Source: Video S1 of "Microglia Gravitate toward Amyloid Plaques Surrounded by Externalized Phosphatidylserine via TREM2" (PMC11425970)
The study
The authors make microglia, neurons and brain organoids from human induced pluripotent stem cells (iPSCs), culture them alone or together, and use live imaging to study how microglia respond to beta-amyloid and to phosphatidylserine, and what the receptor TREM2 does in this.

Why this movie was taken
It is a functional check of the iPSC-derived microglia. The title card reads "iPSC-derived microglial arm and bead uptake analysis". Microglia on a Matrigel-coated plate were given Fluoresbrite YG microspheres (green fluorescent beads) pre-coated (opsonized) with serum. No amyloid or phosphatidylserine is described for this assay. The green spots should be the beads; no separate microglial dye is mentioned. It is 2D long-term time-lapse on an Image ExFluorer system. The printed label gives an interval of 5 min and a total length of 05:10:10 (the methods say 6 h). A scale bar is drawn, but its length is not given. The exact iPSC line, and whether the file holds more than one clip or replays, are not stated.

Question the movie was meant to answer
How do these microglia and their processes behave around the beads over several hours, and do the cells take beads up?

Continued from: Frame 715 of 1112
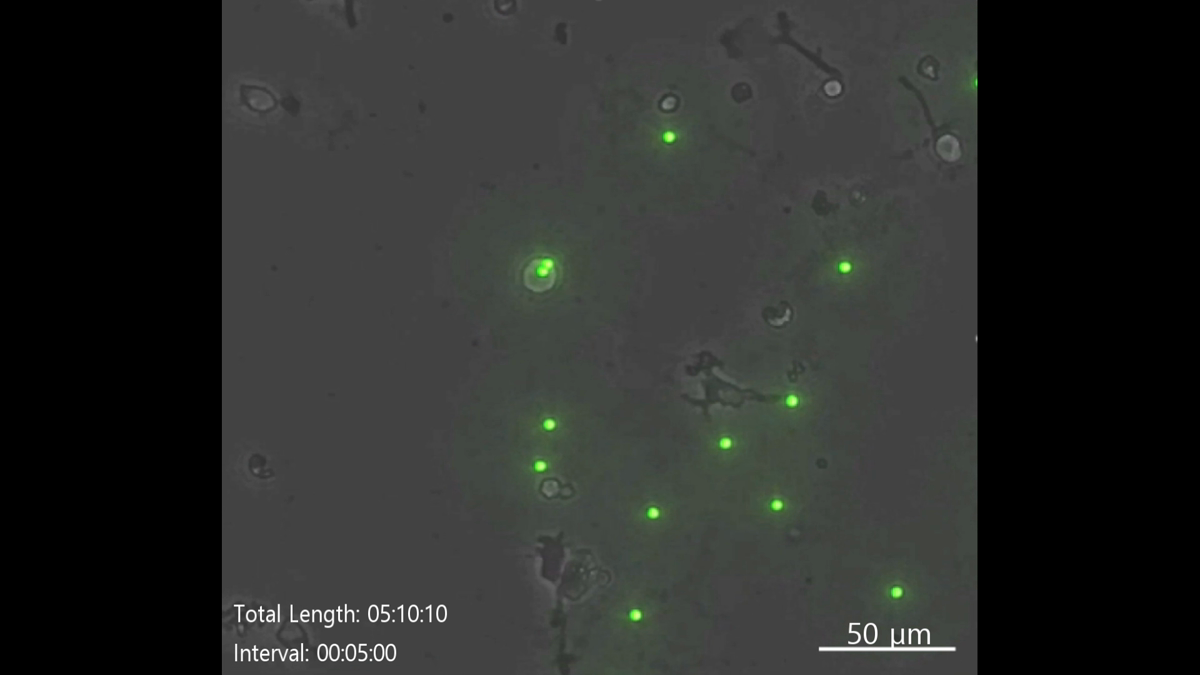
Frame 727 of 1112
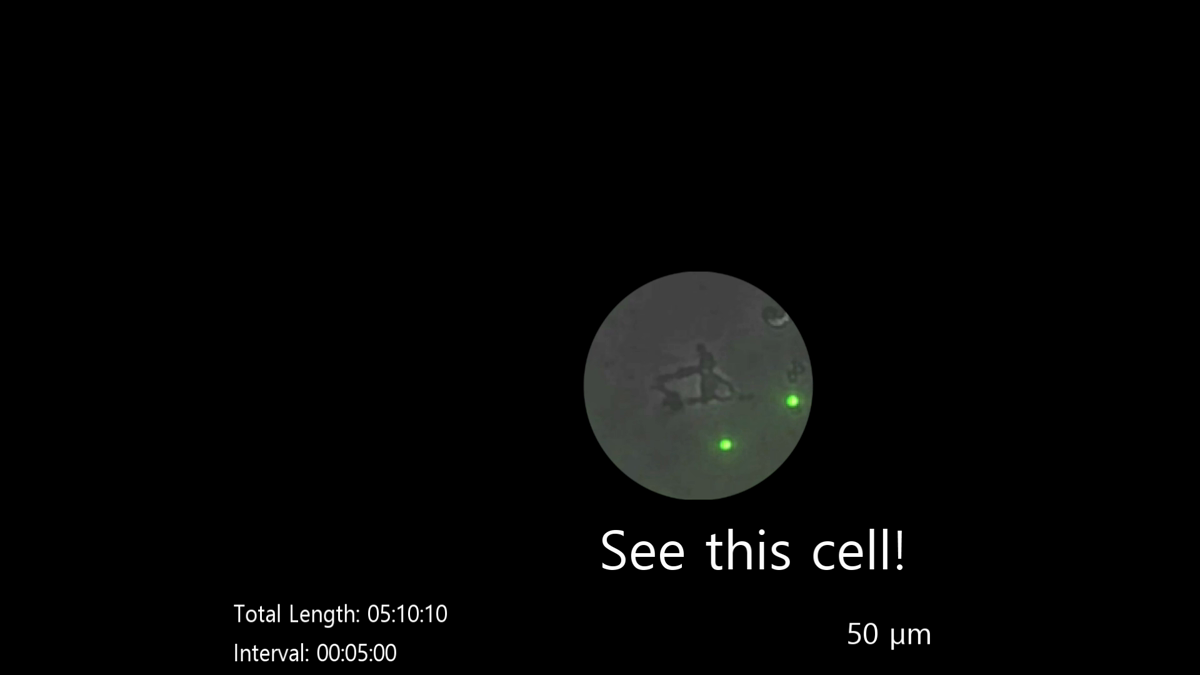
The ruffled microglia leaves its bead behind and keeps moving away from it. In a single 5-min step, it withdraws the tail that had reached the bead, leaving a short stub about 15 µm away, while forked arms push forward by roughly 10 µm on the opposite side and another points upward. Actin assembly at the new arms with myosin-driven retraction at the rear would explain this shift. The bead stays put, so any receptor bonds were weaker than the bead's hold on the Matrigel, or the tail was only lying beside it. A second bead about 15 µm away is also untouched.

In the same step, the pair-carrying cell keeps both beads at its margin, and at the upper right a rounded body with one process gives way to a branched form, probably the same cell respreading.

The authors then mask everything except the ruffled cell, so the hidden neighbours cannot be judged. The highlighted cell shows no bead uptake yet.

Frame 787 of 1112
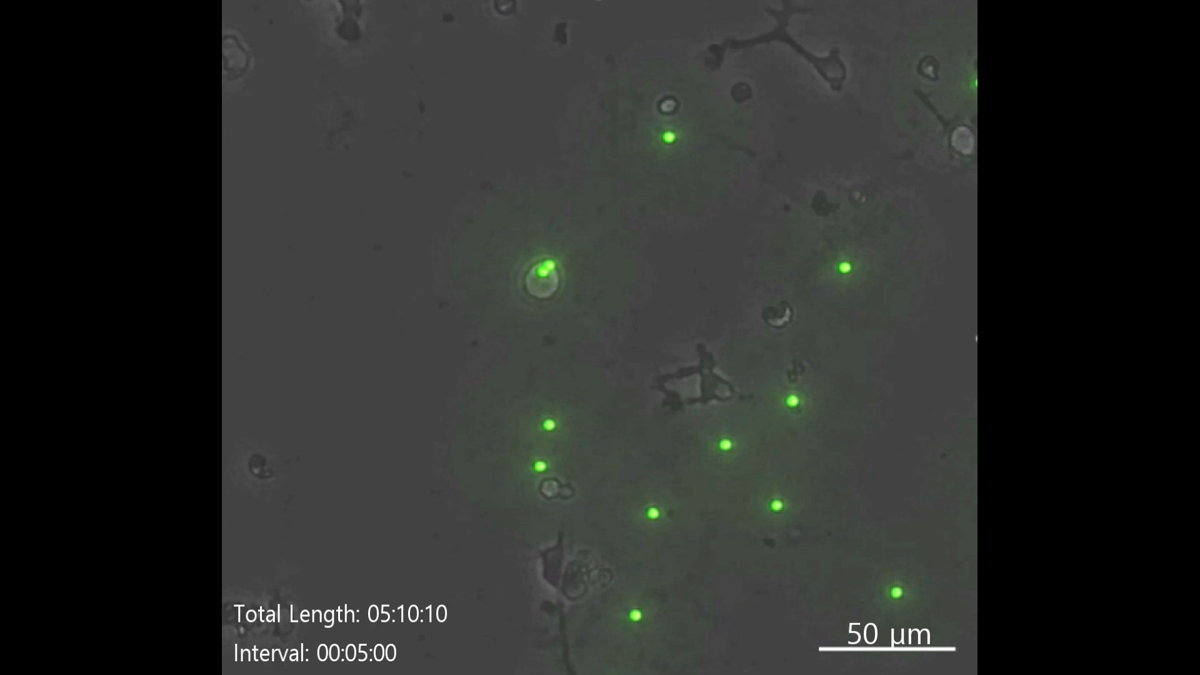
The microglia have not visibly moved on: the highlighted cell has the same forked arms and short stub, and its two nearest beads sit exactly where they were, each still about 15 µm beyond its reach. The mask has simply lifted from the same held time point, so the stillness says nothing about the cell's activity.

The unmasked field shows how differently neighbouring microglia stand at one moment. The highlighted cell has arms out and no bead, and a branched cell at the upper right spans nearly 50 µm, also without one. The compact, rounded pair-carrying cell keeps both beads close together at one edge, one overlapping its body in projection. That overlap would fit a bead lying on the surface or one partly enclosed, so uptake is still unproven. Most other beads have no cell touching them, so searching arms would have to reach them first.

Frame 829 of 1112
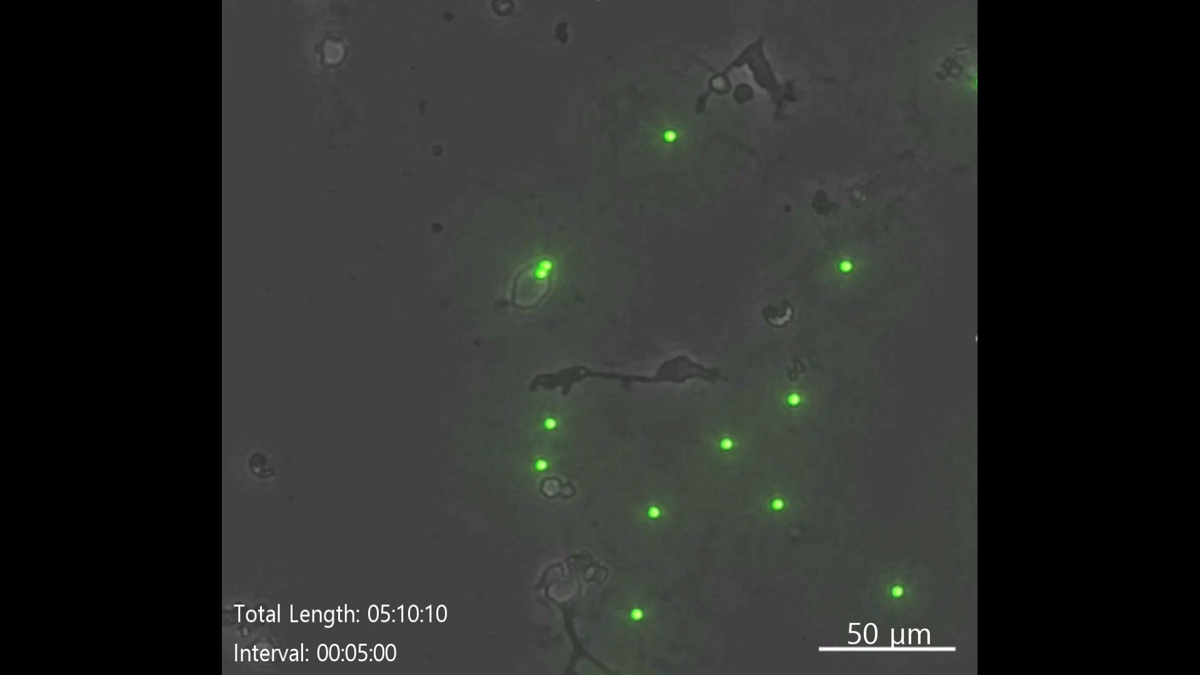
The highlighted microglia replaces its several forked arms with a single long arm with a swollen, ruffled end, while the cell body stays almost in place and a short process persists on its far side. The cell comes to span about 70 µm, its leading end advancing roughly 45 µm over four 5-min steps. Actin assembly at the tip, with microtubules probably supporting the shaft, would explain this fast reach. The tip stops about 15 µm short of the nearest bead, so nothing shows that it senses beads.

The pair-carrying cell stretches away from its beads, which stay together at the opposite end, fitting firm attachment but not proving engulfment. The lower cells spread a broad sheet and withdraw it within about 15 min.

The upper branched cell reaches out and touches a small rounded body; one step later that spot is empty and a matching body lies against the cell about 18 µm away. The cell has probably grabbed and pulled it in, and it may be a dying cell or debris. An opsonized bead about 12 µm from where the body lay stays put.

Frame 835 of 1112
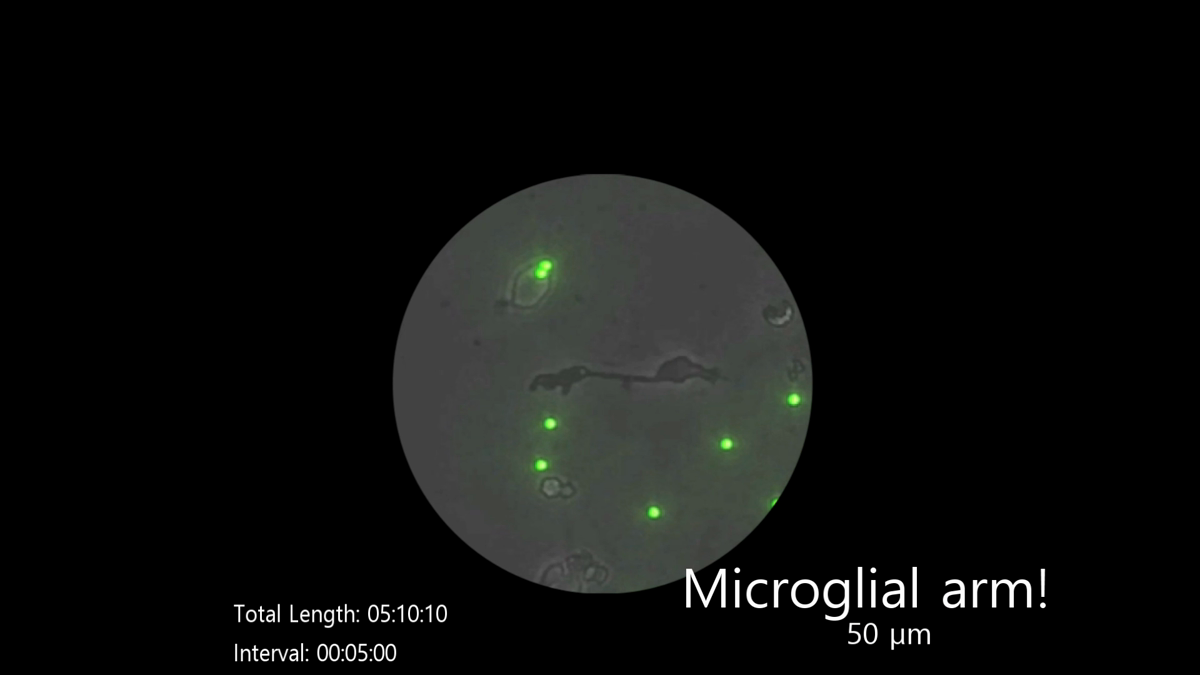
The highlighted microglia does not change over this interval: its arm, body and nearby beads are identical, so this is one held time point and says nothing about how long the arm lasts. The authors now name the structure a "microglial arm", which fits my reading of it as a true cell process.

The held view shows the arm's organisation. A thin shaft of roughly 25 µm joins the thicker cell body to a broad, lobed end, so most of the spread membrane sits at the tip, where actin assembly would probably be concentrated. In zebrafish brain, microglia can form phagosomes at the tips of branches averaging about 20 µm long (PMC9674339), but this tip holds no bead, and the nearest remains about 15 µm away. Whether the cell retracts the arm or pulls its body along it is still open.

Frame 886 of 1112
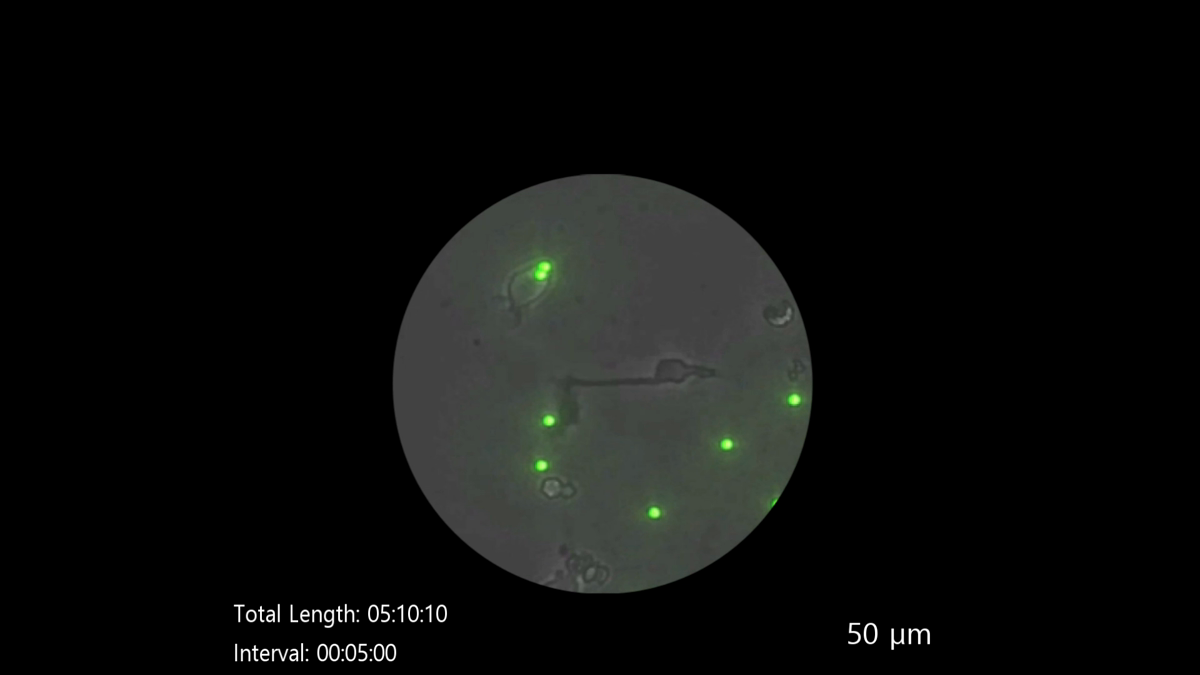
The highlighted microglia redirects its arm toward a bead instead of retracting it or pulling the body along. In what is probably one 5-min step, the lobed end that pointed away from the body is replaced by a blunt flap at right angles to the shaft, reaching down beside the nearest bead. The gap closes from about 15 µm to 2 µm or less. The shaft lengthens and straightens, as if under tension, while the body stays in place. New actin assembly on one side of the tip, with collapse of the old lobes, would explain the turn, though the tip may have swung as a unit.

That bead shifts about 1 µm while its neighbours stay still, so thin membrane may already touch it, perhaps through opsonin receptors. The turn makes local bead detection more plausible than before, but chance searching could do the same, and no cup or uptake is visible.

The pair-carrying cell redirects its short tail and keeps both beads at the opposite end.

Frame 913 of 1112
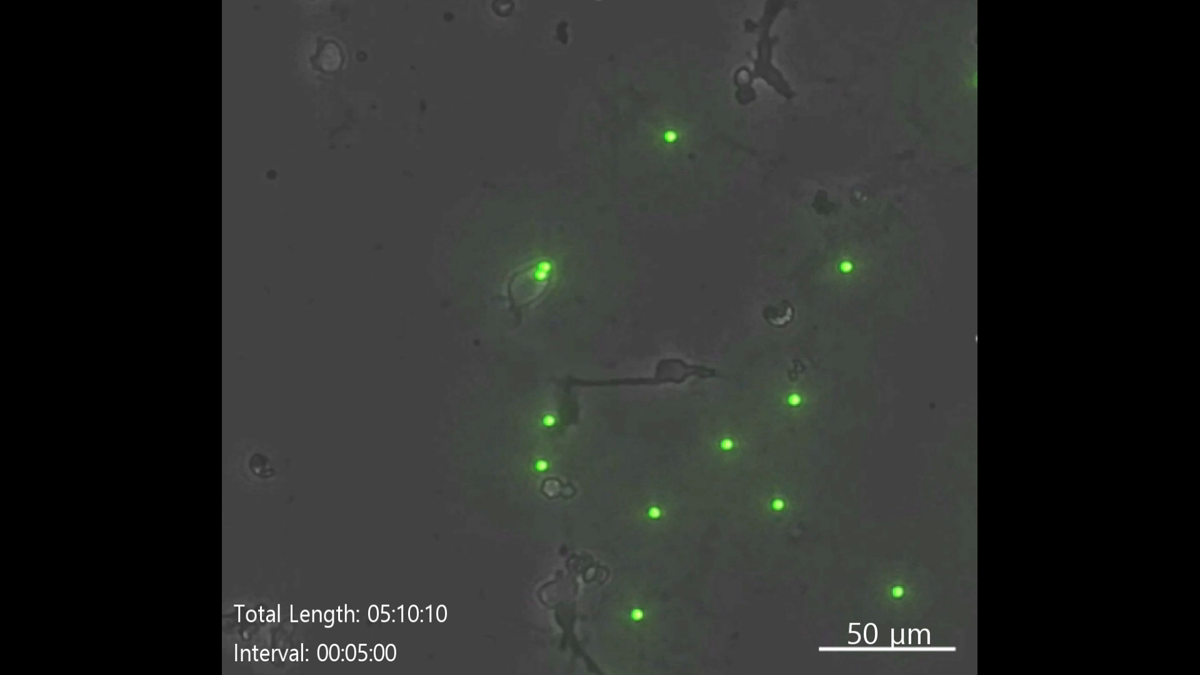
The microglia do not visibly change over this interval. The highlighted cell's arm, flap and body, and the beads, match the previous view exactly, so this is most likely the same held time point with the mask lifted. The apparent persistence of the flap beside its bead therefore does not show stable contact, and the bead is still beside the membrane, with no cup around it.

The unmasked field shows that this close approach is local. The lower cell's long, thin process runs away from the bead about 25 µm to its side, and the branched cell at the upper right has no bead within reach. Its small rounded bodies still lie against its flank, outside its outline, so they may be bound but are not clearly engulfed. Only the pair-carrying cell holds beads. If opsonin receptors have engaged the highlighted cell's bead, it should next move with the arm.

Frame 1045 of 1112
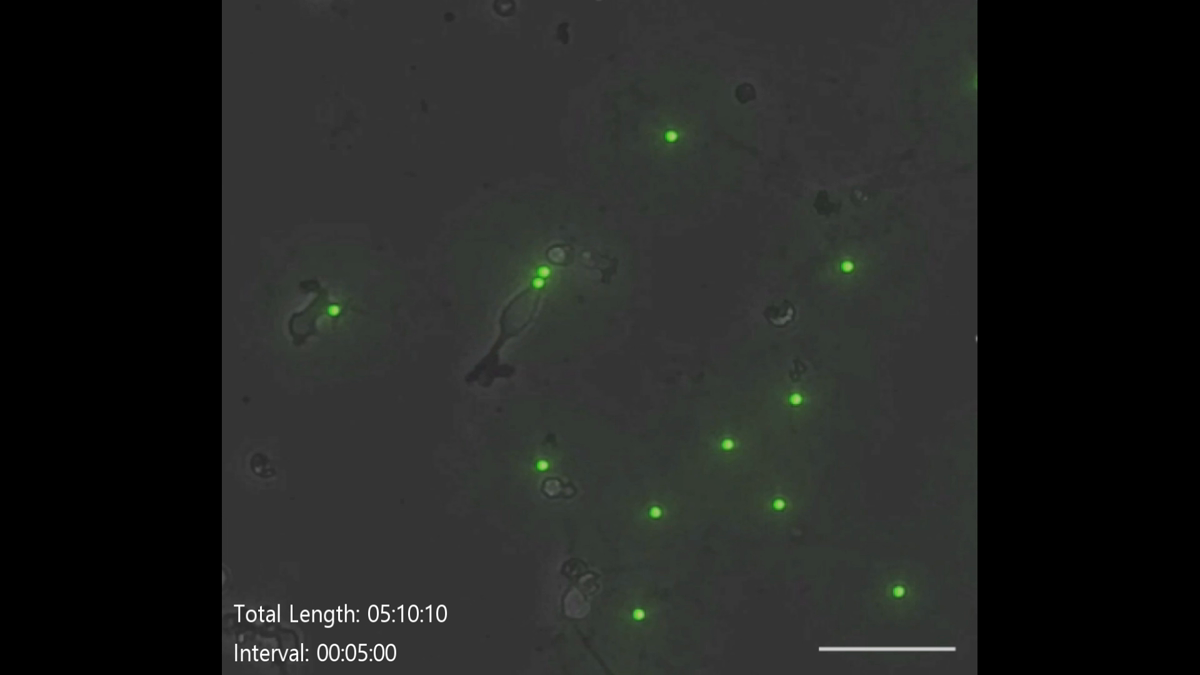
The highlighted microglia captures its bead. Its arm tip keeps a short process on the bead; then, in a single 5-min step, the cell body moves roughly 25 µm up the arm while the bead is drawn about 15 µm to meet it, and one step later bead and body form one compact mass. The cell thus pulled its body along instead of simply retracting the arm, as expected if the tip was anchored. Opsonin receptors probably grip the bead, with actin-myosin contraction reeling in both ends. In zebrafish brain, phagosomes formed at branch tips are carried to the cell body (PMC9674339), and this bead's path would fit, but so would a bead dragged on the surface.

Over the following 50 min or so, the cell respreads arms at both ends, brushes the pair-carrying cell's arm without gaining or losing a bead, and crawls off, carrying its bead to a point about 90 µm from its start while neighbouring beads stay put. The bead lies over the body, then at its margin, so durable capture is clear and engulfment more likely but unproven. Its final dimming is the movie's fade-out, not quenching.

The pair-carrying cell grows a lobed arm opposite its beads. The upper branched cell leaves with one small body apparently attached, but leaves the dark one behind, so that one was not engulfed.

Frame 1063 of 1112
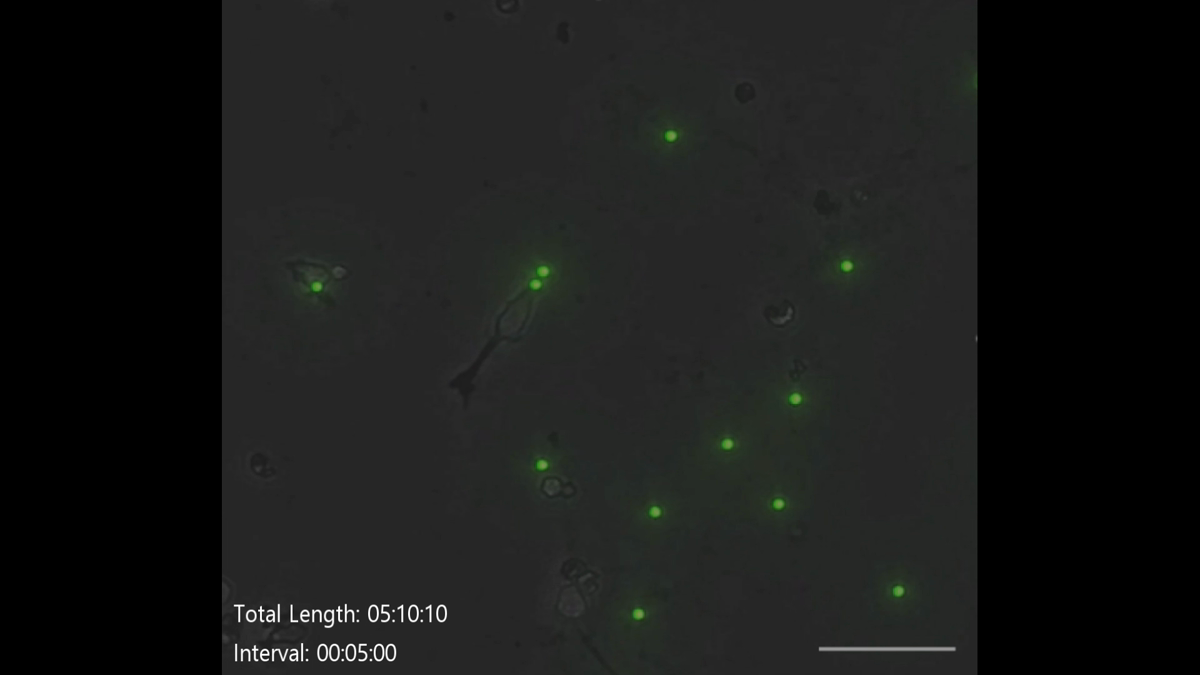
The capturing microglia keeps its bead while it moves again. In a single 5-min step, the cell changes from a compact, lobed body to a flatter, angular one and shifts by several bead diameters. The bead moves about 10 µm, two and a half diameters, with it, while free beads stay put. It now overlaps the trailing part of the body, as expected if actin pushes the front forward and the cortex or a phagosome carries the bead. Surviving another shape change strengthens durable capture, though a flat projection still cannot place the bead inside.

The pair-carrying cell lengthens and narrows its arm, turning the lobed end into a slimmer, forked tip, while both beads barely move at the opposite end. A small rounded body and an irregular fragment that had appeared beside them disappear again; detachment or departure is as plausible as uptake.

The outlines then hold as the movie fades, so dimming does not report bead loss.

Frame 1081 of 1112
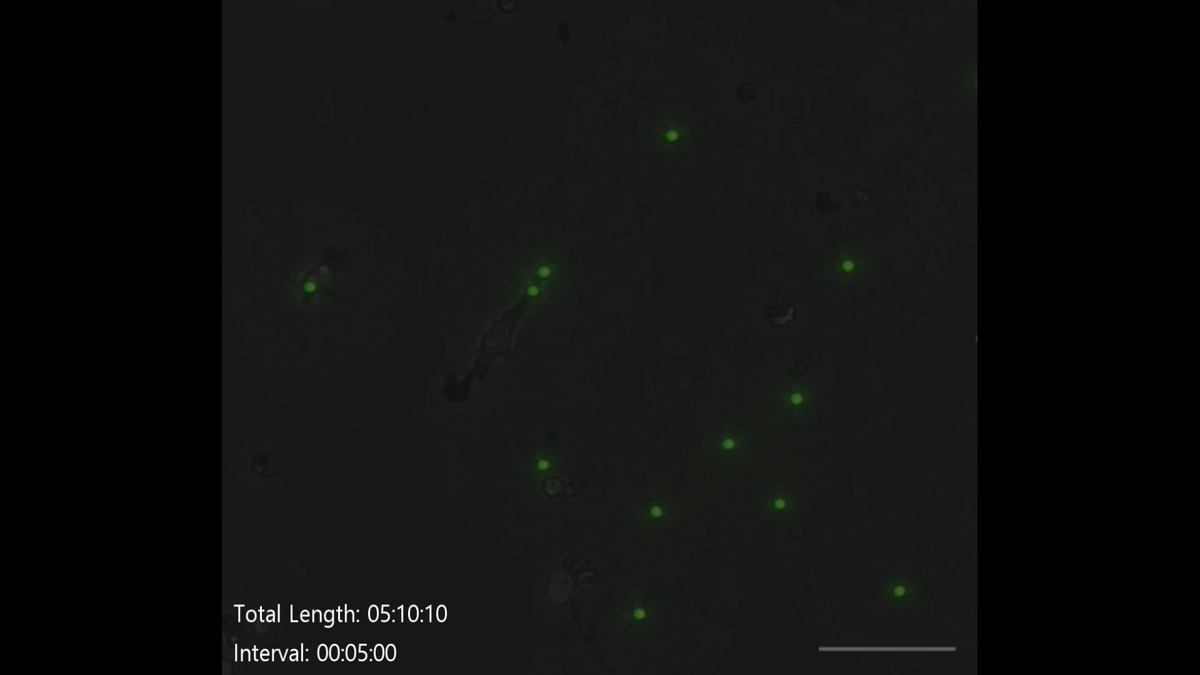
The bead-capturing microglia keeps its bead through two more abrupt changes, probably successive 5-min steps. It first gathers into a compact, dark body around the bead, which moves nearly two bead diameters. It then thins out on the far side, leaving the bead near one edge and partly returned. Free beads stay put, so the cell is moving this one. Cortical flow or a moving phagosome could do that, and the flat view still cannot separate surface binding from engulfment.

The pair-carrying cell shortens its arm and then re-extends it, its forked tip becoming blunt. Its body shifts along the arm, away from the beads, leaving a narrow tail behind. The nearer bead follows by about half a diameter while the outer one stays still, so the gap between them widens. This supports separate attachment. The outer bead may now be held mainly by Matrigel, so my "both beads carried" may no longer apply to it.

